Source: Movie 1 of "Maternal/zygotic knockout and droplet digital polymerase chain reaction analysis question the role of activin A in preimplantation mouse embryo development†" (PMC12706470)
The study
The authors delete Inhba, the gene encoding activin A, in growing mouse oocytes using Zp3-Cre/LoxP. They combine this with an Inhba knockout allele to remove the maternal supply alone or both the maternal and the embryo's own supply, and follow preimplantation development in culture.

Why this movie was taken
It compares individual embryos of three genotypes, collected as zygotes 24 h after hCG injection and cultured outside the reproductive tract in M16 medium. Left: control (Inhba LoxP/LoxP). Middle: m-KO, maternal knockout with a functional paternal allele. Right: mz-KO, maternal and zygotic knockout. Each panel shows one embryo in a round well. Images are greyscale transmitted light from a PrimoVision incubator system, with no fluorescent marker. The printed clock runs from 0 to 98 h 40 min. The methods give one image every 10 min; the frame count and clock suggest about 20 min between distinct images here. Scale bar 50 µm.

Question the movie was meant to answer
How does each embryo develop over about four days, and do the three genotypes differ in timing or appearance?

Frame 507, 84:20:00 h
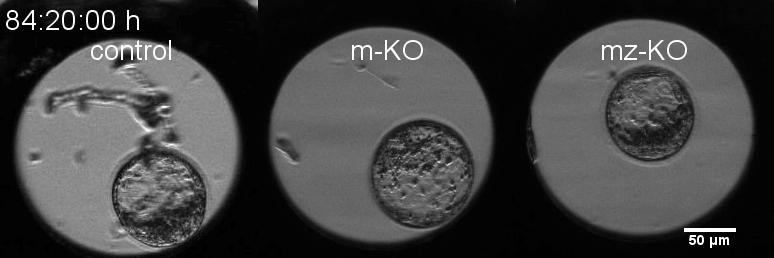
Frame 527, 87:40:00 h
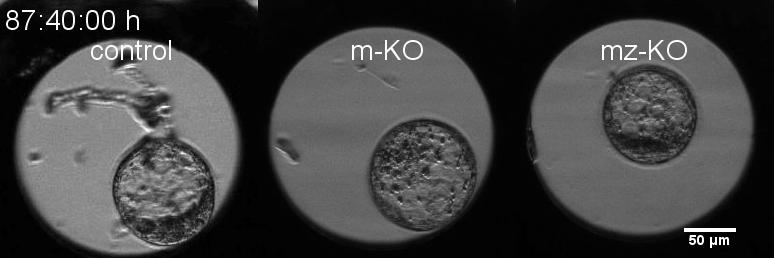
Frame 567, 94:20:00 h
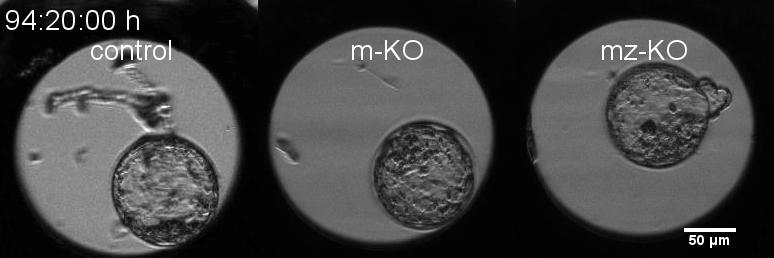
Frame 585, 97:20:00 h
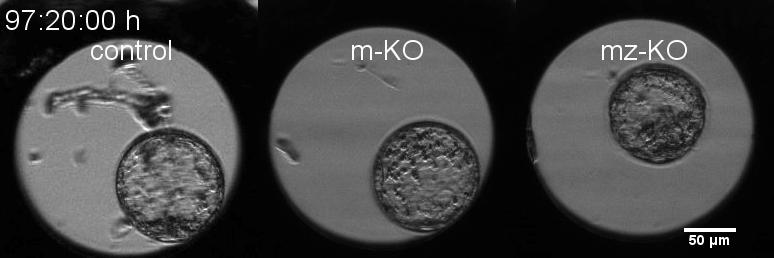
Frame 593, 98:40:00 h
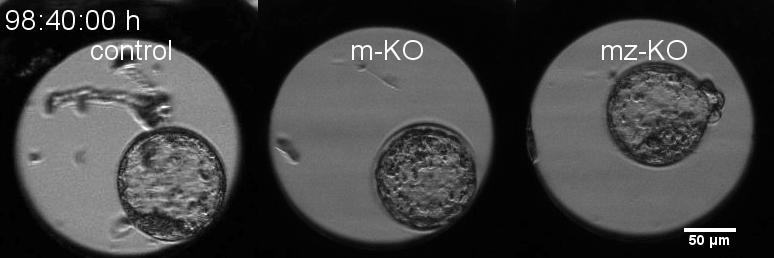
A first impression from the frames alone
Reversible hatching: trophectoderm comes out, withdraws and comes out again. Frames: a bump at about 93 h becomes a lobed cell protrusion at 94 h 20 min. It shrinks to a corner by 95 h 50 min, the outline is round at 97 h 20 min, and a lobed cluster emerges on the same side by 98 h 40 min. No detached cells remain in the well. Inference: one existing breach probably serves both extrusions, so hatching may depend on continuing cavity pressure, with actomyosin contraction helping to withdraw cells. A fixed opening would let pressure be related directly to the extruded volume.

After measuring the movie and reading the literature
Hatching embryo slips back into its shell
One mouse embryo starting to hatch pushed a knot of outer cells through its shell, lost most of it and then all of it back inside in two sudden steps as the whole embryo shrank a little, and pushed cells out again at the same place each time it refilled.

One embryo was seen to do this, so nothing here speaks for other embryos or for the genotype. In the mz-KO embryo a bump forms on the upper right at about 93:00 h and is a lobed cluster of cells by 94:20. It stays large for an hour, shrinks at 95:30 and is only a corner at 95:40. A smaller bump then grows until 97:00 and is gone at 97:10; the outline stays flush until 97:40, and a new cluster grows to the last frame. Two withdrawals therefore occur, of which one is complete. The outside area runs from 740-1030 um2 at the peak to about 180, about 300, about 80 (noise level) and 711. All three outgrowths point the same way, 15-23 degrees above horizontal.

The rest of the embryo shows the likely cause. A fresh measurement of the body, away from the hernia and the text, gives 98 to 94 um at the first withdrawal and 96 to 93 um at the second, with slow refilling between. These are the two largest one-frame drops in the period, 2 of 2. Cells merely moving inside would have made the body larger, so total volume fell. The same embryo collapsed before hatching, and the m-KO and control embryos collapse in the same way inside their zonae: collapse was seen in 3 of 3 embryos, herniation in 1 of 3.

Some measurements go against a tidy story. Frame-to-frame changes in hernia and body do not correlate (rho 0.21), and at the first event half of the hernia was lost one frame before the body shrank. The leak may have begun in the extruded cells, or they may have contracted first. Ten-minute frames cannot decide. The zona gap is not resolved, and the zona arc looks continuous over the site at 97:10, so reuse of a single breach is inferred.

The first reader's pressure idea fits the size data but pressure was never measured; the myosin idea has no test here. The source paper plots only the start of hatching, and its time-lapse results do not mention withdrawal (Figures 1 and 3 and the graphical abstract viewed). Most of the behaviour is known: in mouse figure-of-eight hatching the outside part collapsed in 64 of 74 embryos, typically twice, and re-expanded. What remains new is one complete return of the hernia with only mild shrinkage. Re-scoring existing time-lapse sets for undone first herniations would settle whether it is common.

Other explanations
1. Cluster shed or out of focus: about 0.04. Frame 574 catches it shrinking while attached and nothing is left outside in plane, but there is no 3D. 2. Different opening each time: about 0.07. Angle 15-23 deg in 3 of 3 outgrowths; against: the gap is not resolved and at 584 the ghost zona arc looks continuous over the site. 3. Bulge under intact, stretched zona: about 0.07. Lobed naked outlines and a dark rim line across the base at 566-573 argue against it; the continuous arc at 584 argues for it. 4. Local contraction or leak of the extruded cells first, body following: about 0.1 as the sole cause. The 573-574 order favours it; the body shrinkage in 2 of 2 events and in the unhatched state is not explained by it alone. 5. Genotype effect: cannot be judged from 1 embryo; about 0.03. The paper finds hatching time similar between m-KO and control, and most parameters comparable between m-KO and mz-KO. 6. Drift or splice: about 0.01.

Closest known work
Nearest: PMC5383253 (opened), mouse blastocysts on PrimoVision. In figure-of-eight hatching the part outside the zona collapsed (area loss of 50% or more) in 64 of 74 embryos (86.5%), median 2 times; Fig 8 shows collapse within 5 min and re-expansion by 24 min later. Same: repeated abrupt loss and regain of the outside part. Left as new: complete return flush with the zona (seen once here), and a mild body shrinkage below their 50% threshold (they score inside collapse in 0 of 74). I did not watch their movie, so full return may be in it. Others opened: PMC6334947, human, contractions in 22 of 28; PMC10546075, collapse review, cites Niimura 2003 (not opened) on weak contractions possibly helping mouse hatching; PMC12043133, mouse sodium and collapse; PMC3606362, opening size and entrapment; PMC5911372 and PMC7015891, no match for the withdrawal terms. PMC4491087 is not in the open collection.

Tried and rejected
Masks in checks leaked or saturated, and the m-KO trace in a check failed near the well wall: not used. A check circle fits failed at several frames and a check at 584; the body diameters were therefore remeasured in a check, which lowered the drops from my first report (101-104 to 96 um became 98 to 94). Constant-volume relocation was tested and rejected at both events taken whole, but not for the single step 573-574. Frame-to-frame coupling was tested and not found (rho 0.21). 'Fully in' for both withdrawals was narrowed to 1 of 2. Literature searches on retraction or re-entry gave no closer open paper.

